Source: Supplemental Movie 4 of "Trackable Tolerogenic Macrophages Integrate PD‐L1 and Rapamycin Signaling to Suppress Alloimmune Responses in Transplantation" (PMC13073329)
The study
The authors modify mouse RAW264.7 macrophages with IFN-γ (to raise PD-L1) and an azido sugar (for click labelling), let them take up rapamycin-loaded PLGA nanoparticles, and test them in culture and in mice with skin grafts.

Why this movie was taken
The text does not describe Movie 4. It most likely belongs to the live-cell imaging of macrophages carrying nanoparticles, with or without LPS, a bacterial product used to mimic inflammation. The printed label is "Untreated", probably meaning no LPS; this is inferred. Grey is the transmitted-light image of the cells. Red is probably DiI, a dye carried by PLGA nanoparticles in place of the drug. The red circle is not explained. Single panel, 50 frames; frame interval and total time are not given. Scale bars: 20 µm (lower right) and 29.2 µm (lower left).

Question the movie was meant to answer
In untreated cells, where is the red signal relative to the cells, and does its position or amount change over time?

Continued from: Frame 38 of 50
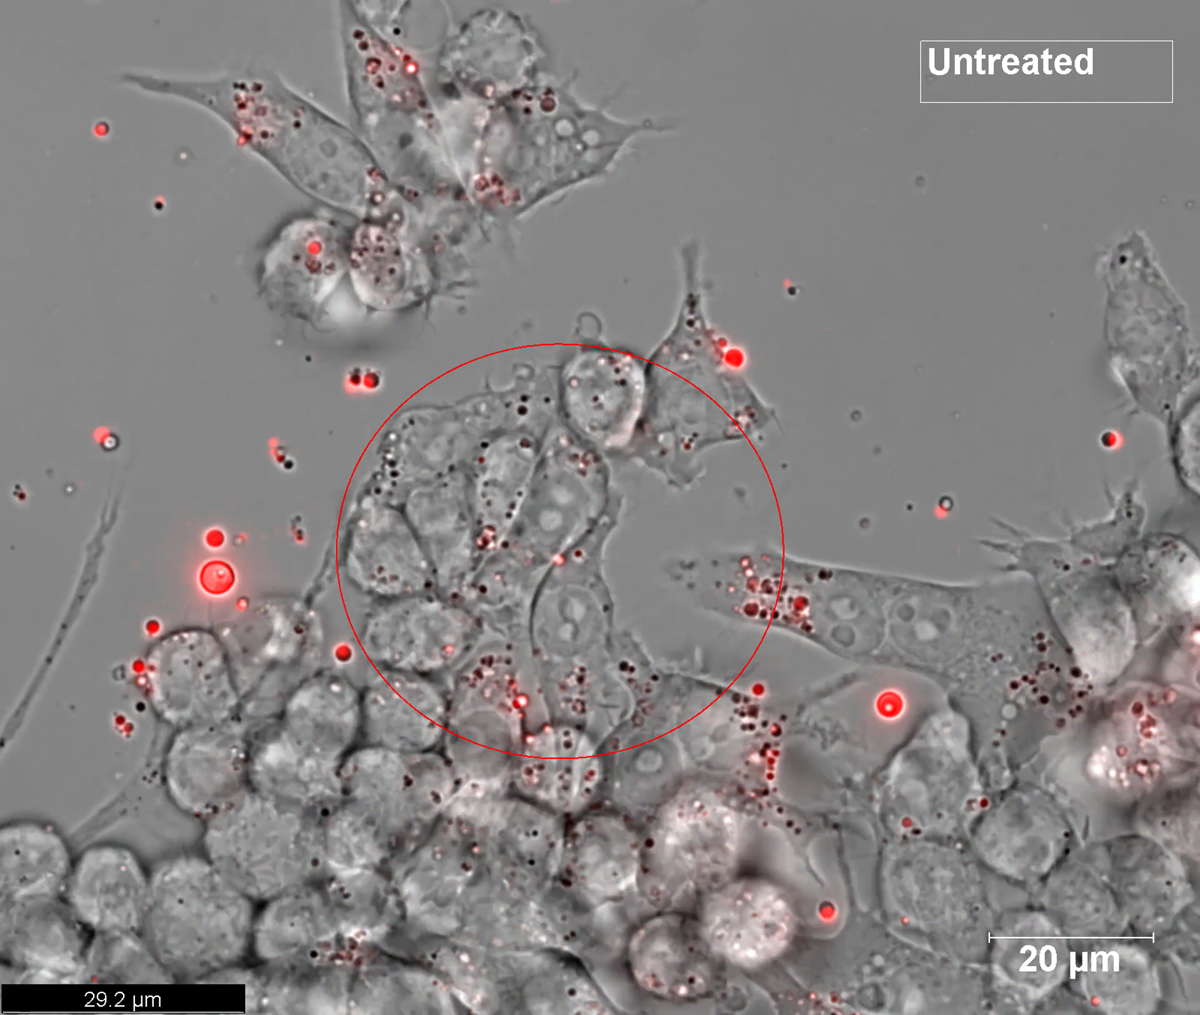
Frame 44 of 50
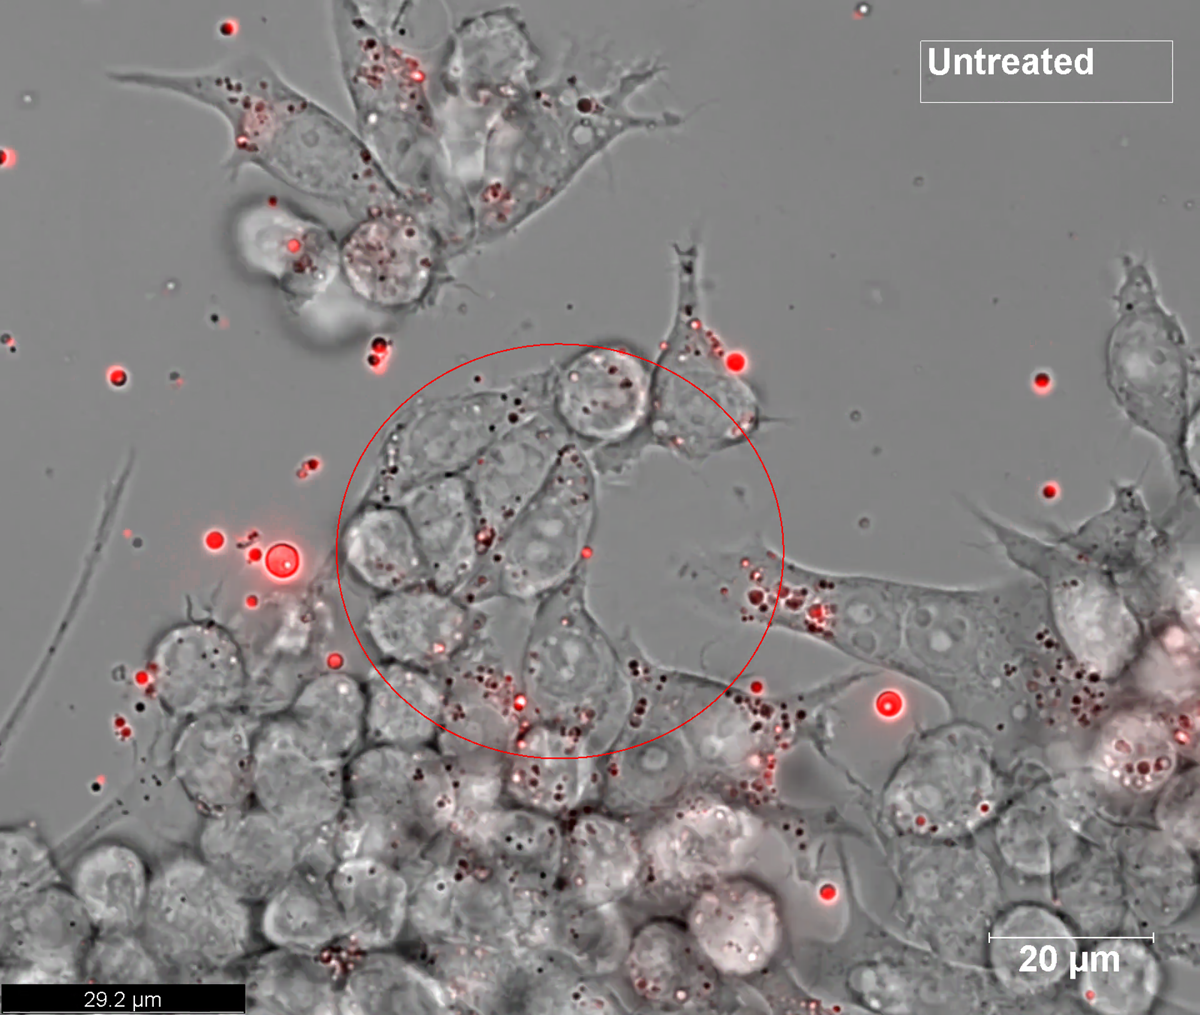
The macrophages lose spread area in several places, and their cargo follows the cell bodies. In the separate group, the lobed cell ruffles until frame 43, then its body blurs as it rounds and probably lifts off the substrate. Its DiI-positive sphere shifts about 2.5 µm with it, which strengthens the case that the sphere is inside or firmly bound. Its neighbour becomes circular, its granules spread through the body.

The triangular cell draws in its corner and lower sheet, while its edge sphere stays in place. Inside the cluster, a cell with two nucleoli moves its nucleus about 5 µm toward the pile, leaving a narrow, granule-filled end that points toward the triangular cell. The small sphere at its border with the cell below shifts about 3 µm out to its free side margin, perhaps carried on the surface.

The cell below the isolated sphere retracts its blunt protrusion by about frame 41, so this was not sustained pursuit; the small DiI-positive particle at its corner stays with it, so it is bound or internal. The largest sphere drifts about 8 µm back toward the cluster, while its adhered companion stays still. Loaded cells show no clear loss.

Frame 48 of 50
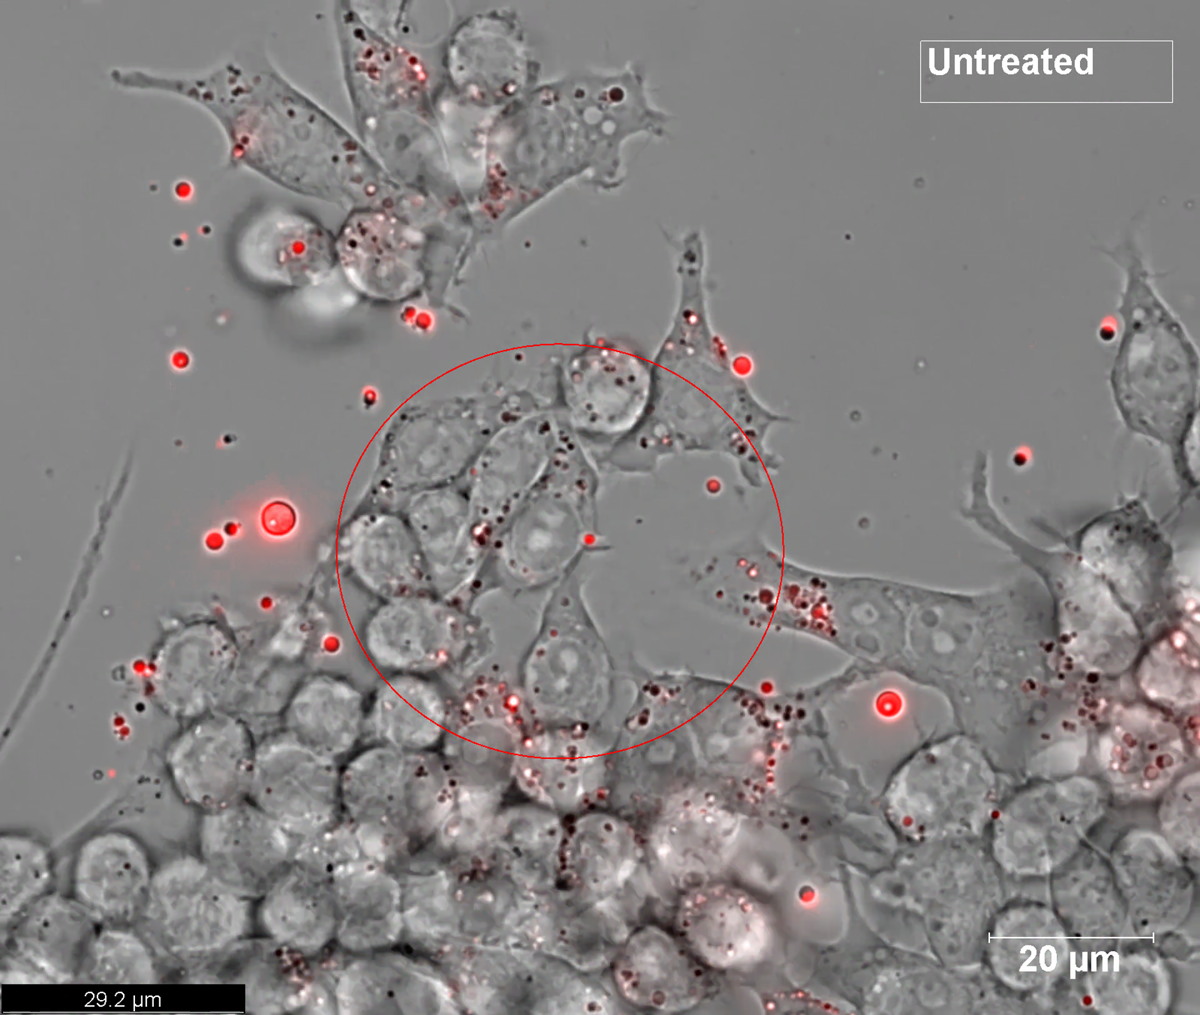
The macrophages swing back from retraction to spreading, and some cargo follows the spreading cytoplasm. The triangular cell flattens and pushes out its lower corner again by frame 48, with granules now inside the new extension. Actin polymerisation probably opens the space and vesicles then enter it, although granules coming into focus would look similar. Its edge sphere barely moves.

In the separate group, the cell with the forked point widens into a broad, ruffled sheet and shows clear vacuoles, possibly macropinosomes. The lobed cell stays rounded, its sphere and granules held together, as expected if it is internal or firmly bound. The elongated cell's nuclei and packed granules hardly shift, so its body movement has paused, while granules at its far end spread along the neighbouring border.

Outside the cells, the largest sphere drifts about 5 µm away again. In the open gap below the triangular cell, a DiI-positive sphere comes into focus by frame 48 where frame 45 was empty and frame 46 showed only a faint blur. It probably settled from above rather than leaving a cell. A DiI-positive clump wavers, then ends beside a neighbour's thin process without visible capture. Loaded cells show no clear loss.

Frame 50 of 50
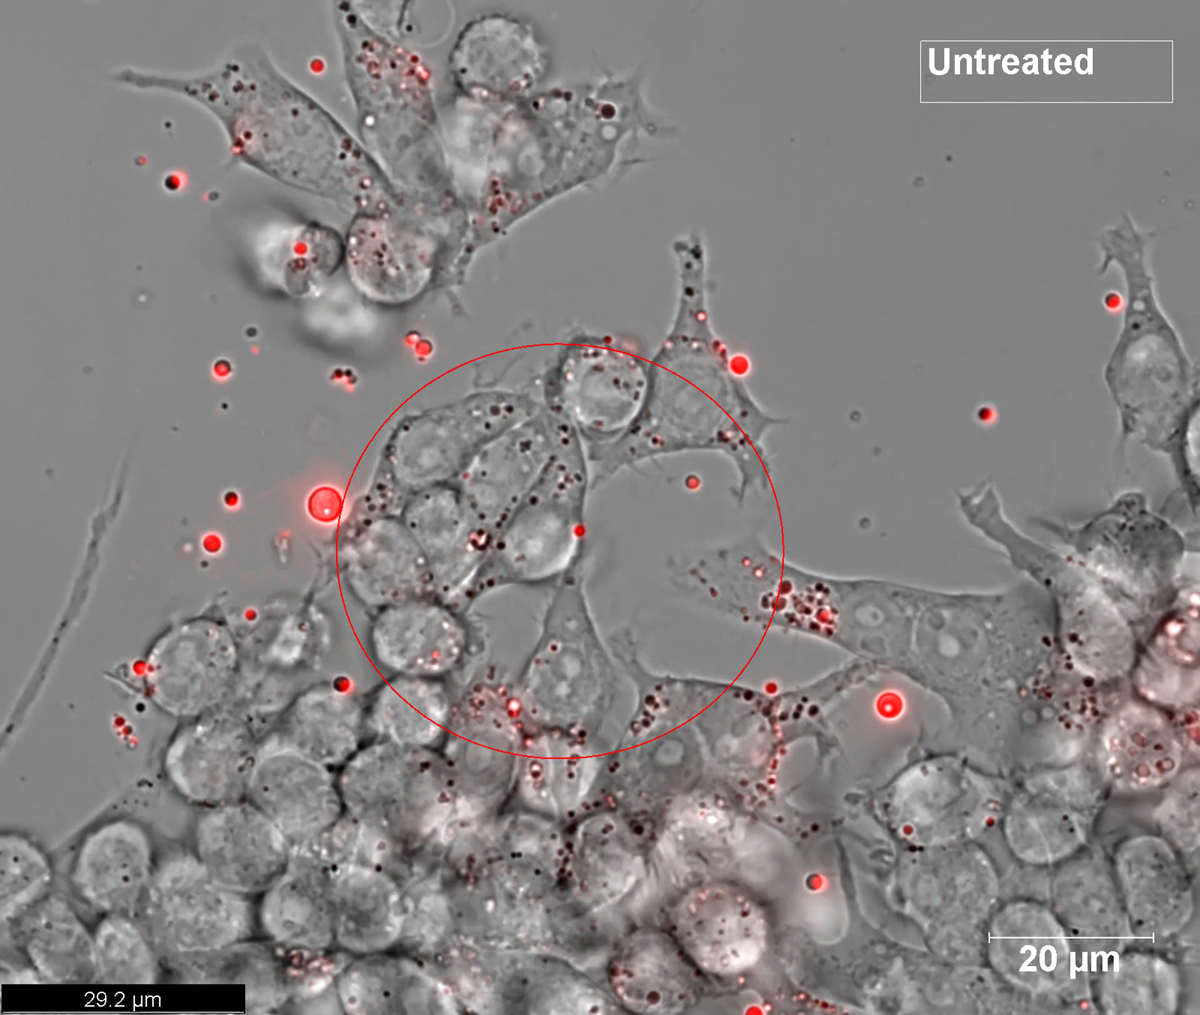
The macrophages end the movie still switching between spreading and rounding, with cargo retained. The cell with the broad ruffled sheet in the separate group pulls it in by frame 50, leaving thin fibres where its edge had been, as expected when a lamella retracts from adhesions. Its vacuoles become less distinct, through shrinkage or focus.

In the cluster, the cell with two nucleoli rounds up and brightens around its nucleus, while its narrow, granule-filled end remains. The small DiI-positive sphere moves about 1.5 µm and stays on its margin, supporting surface attachment rather than uptake. The lobed cell remains rounded and partly out of focus, its sphere held in place. The largest sphere drifts nearly 7 µm back to the cluster edge, mostly in the last step, without visible capture.

Across the movie, internal DiI stays in granules that rearrange and follow cell bodies, while many external particles wander freely. One small particle ends on or inside the rounded cell below the isolated sphere, a probable but unproven capture. I saw no release; slow leakage or dye transfer cannot be excluded.

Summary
RAW264.7 macrophages continually remodel actin-rich edges while holding ingested cargo in cytoplasmic vesicles. From frame 1, many cells carry granules with DiI signal (probable dye), consistent with endolysosomes, though no marker confirms this. Times are frame numbers because no interval is given.

Edges cycle without sustained spreading. The triangular cell spreads a sheet by frame 17, withdraws it by 20 and re-extends it by 23. The lobed cell alternates between lobes and rounding, then probably lifts partly off by frame 44. Small edge movements leave cargo in place, whereas whole-body movement carries it. The elongated cell's body creeps from the first frames: its leading nucleus moves about 9 µm by frame 29, another 7–8 µm over frames 29–38, and then slows. Its granules follow with a lag, probably drawn by actomyosin contraction. Granules also regroup locally, as in the vacuolated cell (frames 23–29), probably along the cytoskeleton.

External particles behave differently. Some drift or touch cells and leave, while others stay attached. One sphere at a cell junction turns into a diffuse patch at frame 23, probably by moving in depth. No phagocytic cup is visible, but one small particle moves from a rounded cell's margin to within its outline (frames 30–35) and stays with it, a possible capture.

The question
The movie answers partly. Position is clear: DiI signal lies in cytoplasmic granules outside the nuclei, at cell edges and on free particles (frames 1, 11, 23, 35, 50). It changes position, because granules rearrange and follow cell bodies while free particles wander.

Amount is less certain. DiI signal over the cell area, away from bright particles, stays within about 5% between the first and last ten frames, and I saw no release. Total signal rises by about 6%, while free particles outside cells roughly double, from about 5 to 10. Settling explains at least some of this: one sphere sharpens from a faint blur in an empty gap (frames 45–48). Unseen release remains possible. Focus changes, one focal plane and no membrane marker limit quantification, and DiI cannot report rapamycin. This clip has no LPS comparison; the paper's LPS clips show a different, sparser field, so amounts cannot be compared directly.

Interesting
1. Macrophages touch free particles without visibly engulfing them (frames 19–20, 31–38), with one small possible exception (frames 30–35). Their uptake may be saturated, or the larger particles may be too large or poorly opsonised. I am fairly sure of the contacts, but not the cause. Adding differently labelled, opsonised particles to loaded and unloaded cells, with a membrane dye and z-stacks, would test this.

2. The elongated cell's leading nucleus travels about 20 µm and its granules about 13 µm. The granules curve around the rear nucleus in frame 1 but trail behind both nuclei by frame 50, and much of the lag appears by frame 17. Cargo may be held at the rear, perhaps by cytoskeletal organisation. I am confident of the separation, but a line between the nuclei means this may be two apposed cells rather than one binucleate cell. Membrane, tubulin and LAMP1 labels would help, followed by microtubule or myosin inhibition.

3. Many dark granules carry little DiI signal. They could be lipid droplets, dye-depleted particles or weakly labelled cargo. DiI was stable in PLGA particles in other work (PMC8399891), which makes simple leakage less likely. Confidence is low because channels may be misregistered. Simultaneous imaging with a spectrally distinct lipid-droplet dye and covalently labelled PLGA, plus particle-free controls, would distinguish them.

